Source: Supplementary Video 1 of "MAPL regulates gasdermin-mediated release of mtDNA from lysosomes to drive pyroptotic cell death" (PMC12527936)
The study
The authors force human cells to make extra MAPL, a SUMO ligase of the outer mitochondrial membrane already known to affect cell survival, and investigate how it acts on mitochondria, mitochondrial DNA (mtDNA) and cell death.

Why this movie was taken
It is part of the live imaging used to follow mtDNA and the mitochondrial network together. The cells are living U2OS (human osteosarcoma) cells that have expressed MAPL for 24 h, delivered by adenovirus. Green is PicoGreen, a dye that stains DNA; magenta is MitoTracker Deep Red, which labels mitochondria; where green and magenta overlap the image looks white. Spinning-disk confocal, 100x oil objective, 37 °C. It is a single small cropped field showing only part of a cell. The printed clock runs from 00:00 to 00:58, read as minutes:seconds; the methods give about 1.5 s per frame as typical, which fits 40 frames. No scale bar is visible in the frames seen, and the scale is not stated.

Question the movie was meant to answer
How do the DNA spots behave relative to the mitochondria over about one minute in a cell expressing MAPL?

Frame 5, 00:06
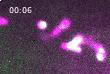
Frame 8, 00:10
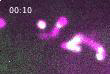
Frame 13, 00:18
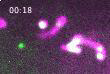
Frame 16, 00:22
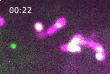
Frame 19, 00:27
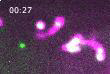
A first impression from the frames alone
The DNA particle separates from the mitochondrial tip at a falling speed, like recoil after detachment, then creeps steadily. Seen: no free particle at frame 9. The earlier note places it touching the tip at frame 10. By frame 11 it is more than three mitochondrial widths away. The next step is about a third as long and the one after about a third of that, followed by several nearly equal small steps through frame 16. The tip has no DNA spot at frame 9, and the large DNA masses behind it do not visibly shrink. Established: at cellular scale a particle has no inertia, so it cannot coast after being expelled; slowing needs a pull that relaxes or a motor that lets go. Inference: besides motor transport, the particle could have been held at the tip under tension by a thin tether or stretched cytoskeleton and snapped back when freed. A vesicle passing over the tip remains a serious rival, because only one frame shows contact.

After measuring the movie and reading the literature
DNA particle runs and stops; recoil untested
One DNA-stained particle, seen in a single frame touching the end of a mitochondrion, moves away fast and then slows, but the same particle twice makes a shorter run-and-stop elsewhere, so ordinary transport is a simpler account than an elastic snap-back, which one event sampled every 1.5 seconds cannot test.

Untested first: recoil needs many departures, fast three-dimensional sampling, a tether marker and nocodazole. None exists here, so mechanism is inference, and everything below concerns one particle in one movie.

In a cell overproducing MAPL, a DNA-stained particle appears beside the tip of a branched mitochondrion and leaves leftwards. The first reader saw its speed fall and suggested recoil. The motion is real. Absent at frame 9, the particle abuts the tip at frame 10, then steps 27.7, 8.8, 2.7, 2.9, 2.0 and 2.8 px per 1.5 s. The first step is three to four mitochondrial widths. Drift and repeated frames do not explain it.

Recoil does not follow. The slowing rests on one intermediate step: a constant run that stops after 1.9 s and an exponential relaxation both fit (residuals 0.16 and 0.28 px). The same particle also makes two later, shorter runs away from that tip. In one (frames 25-27) it covers 30 px, speeds up and stops at once; in the other (frames 29-31), dim and less certain, the steps fall. It reverses in between, and part of the creep is shared with the neighbouring round mitochondrion (correlation 0.66). A tether to the mitochondrion would pull the particle back, not outwards (inference).

Several measurements lean the other way. The departure step is the fastest of the track. The tip moves back 1.3 px over frames 9-11, although it does so again in frames 17-19 without a departure. At frame 10 the particle is elongated and bridged by green to the DNA mass, which could be a stretched bud or mere overlap.

The simplest account is run-and-pause transport, at about 0.6 um/s by the Fig. 3a bar or up to twice that (inference). Motor support is indirect: the text reports fewer foci after MIRO1/2 knockdown, but Fig. 3b prints P = 0.0680 on what appears to be that comparison. Release from this tip remains open: another free particle enters the field, nothing marks the tip just before, and the DNA mass is saturated.

The authors show frames 9-11, mirrored, in Fig. 3a and call it rapid, linear release like known vesicle budding. The figure ends before the stop and later runs. Nucleoid-carrying motor-driven tubules and tubules that break under tension are published. None of three other movies has a comparable event. What is left as new is a description of one track.

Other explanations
1) Elastic recoil (about 10%). For: steps fall about three-fold twice; exponential with tau about 1 s fits; departure step is the fastest; the frame-10 object is elongated and bridged by green to the DNA mass, which could be a stretched bud; tip shifts back 1.3 px. Against: no bud or tether in frames 1-9; the bridge points down-right, not along the leftward path; the tip shift recurs without a departure; later runs need no release. A tether to the mitochondrion would pull the particle back, so only a pull from the cytoplasmic side works, and nothing shows one (inference). 2) Passer-by or entry from another depth (about 40%; compatible with transport). For: a second free particle enters at the right edge at frame 34; the first dims after frame 28, probably by defocus (inference); no DNA at the tip before frame 10. Against: abutting the tip at about full brightness at frame 10, with a green bridge. 3) Different particles in frames 10 and 11 (about 5%): similar integrated brightness argues against, weakly. 4) Undirected, for instance tethered or flow-driven, motion (about 10%): shared creep with the round mitochondrion supports it for the creep only. 5) Drift, duplicated frames or display artefact: frame differences uniform (9.6-11.5), drift under about 2.3 px; rejected.

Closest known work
Nearest: PMC12527936 (source, opened): the same event, reported as rapid, linear release; no kinetics in the passages read. Left over as new: only the step lengths, stop, reversal and later runs of this one particle, which are a description and not a mechanism. PMC7478960 (opened, passages): KIF5B/Miro1-driven thin mitochondrial tubules carry nucleoids to their tips; same motor logic, DNA stays inside mitochondria. PMC10998583 (opened, passages): pulled tubules break off with or without mtDNA, or retract; same tension-and-release idea, no recoil of a freed fragment in the passages read. PMC11970507 (opened, passages): VPS35 and endosomal extraction of mtDNA; no recoil there. PMC10017517 (opened, passages): mtDNA-containing TOM20-negative MDVs in fixed cells; no kinetics there. PMC12937800 (abstract only, a lead): cargo on microtubules alternates runs and active pauses.

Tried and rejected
Local mitochondrial motion subtracted: slowing remains, creep shrinks. Run-then-stop and exponential fits: neither excluded. Tip recoil: 1.3 px shift over frames 9-11, not distinguishable from the equal shift in frames 17-19; my first report called this 'no jump', which was too strong. Loss of DNA from the mass: saturated, uninformative. Elongation at frame 10: towards the mass, not along the next step; a bud, a tether or simple overlap with the mass are all possible. At frame 26, during a later run, the spot is also elongated (2.7 x 2.0 px, 58 degrees), roughly along its path. Magenta between tip and particle in frames 10-13: none seen by eye; no positive control for a faint tether, so a miss counts for little. Red at the particle is above background (83-118 against 65-71 in frames 11-25), which may be colour compression or crosstalk or some mitochondrial dye; not resolved. Other movies: no tip departure. Drift and repeated frames: not an issue.

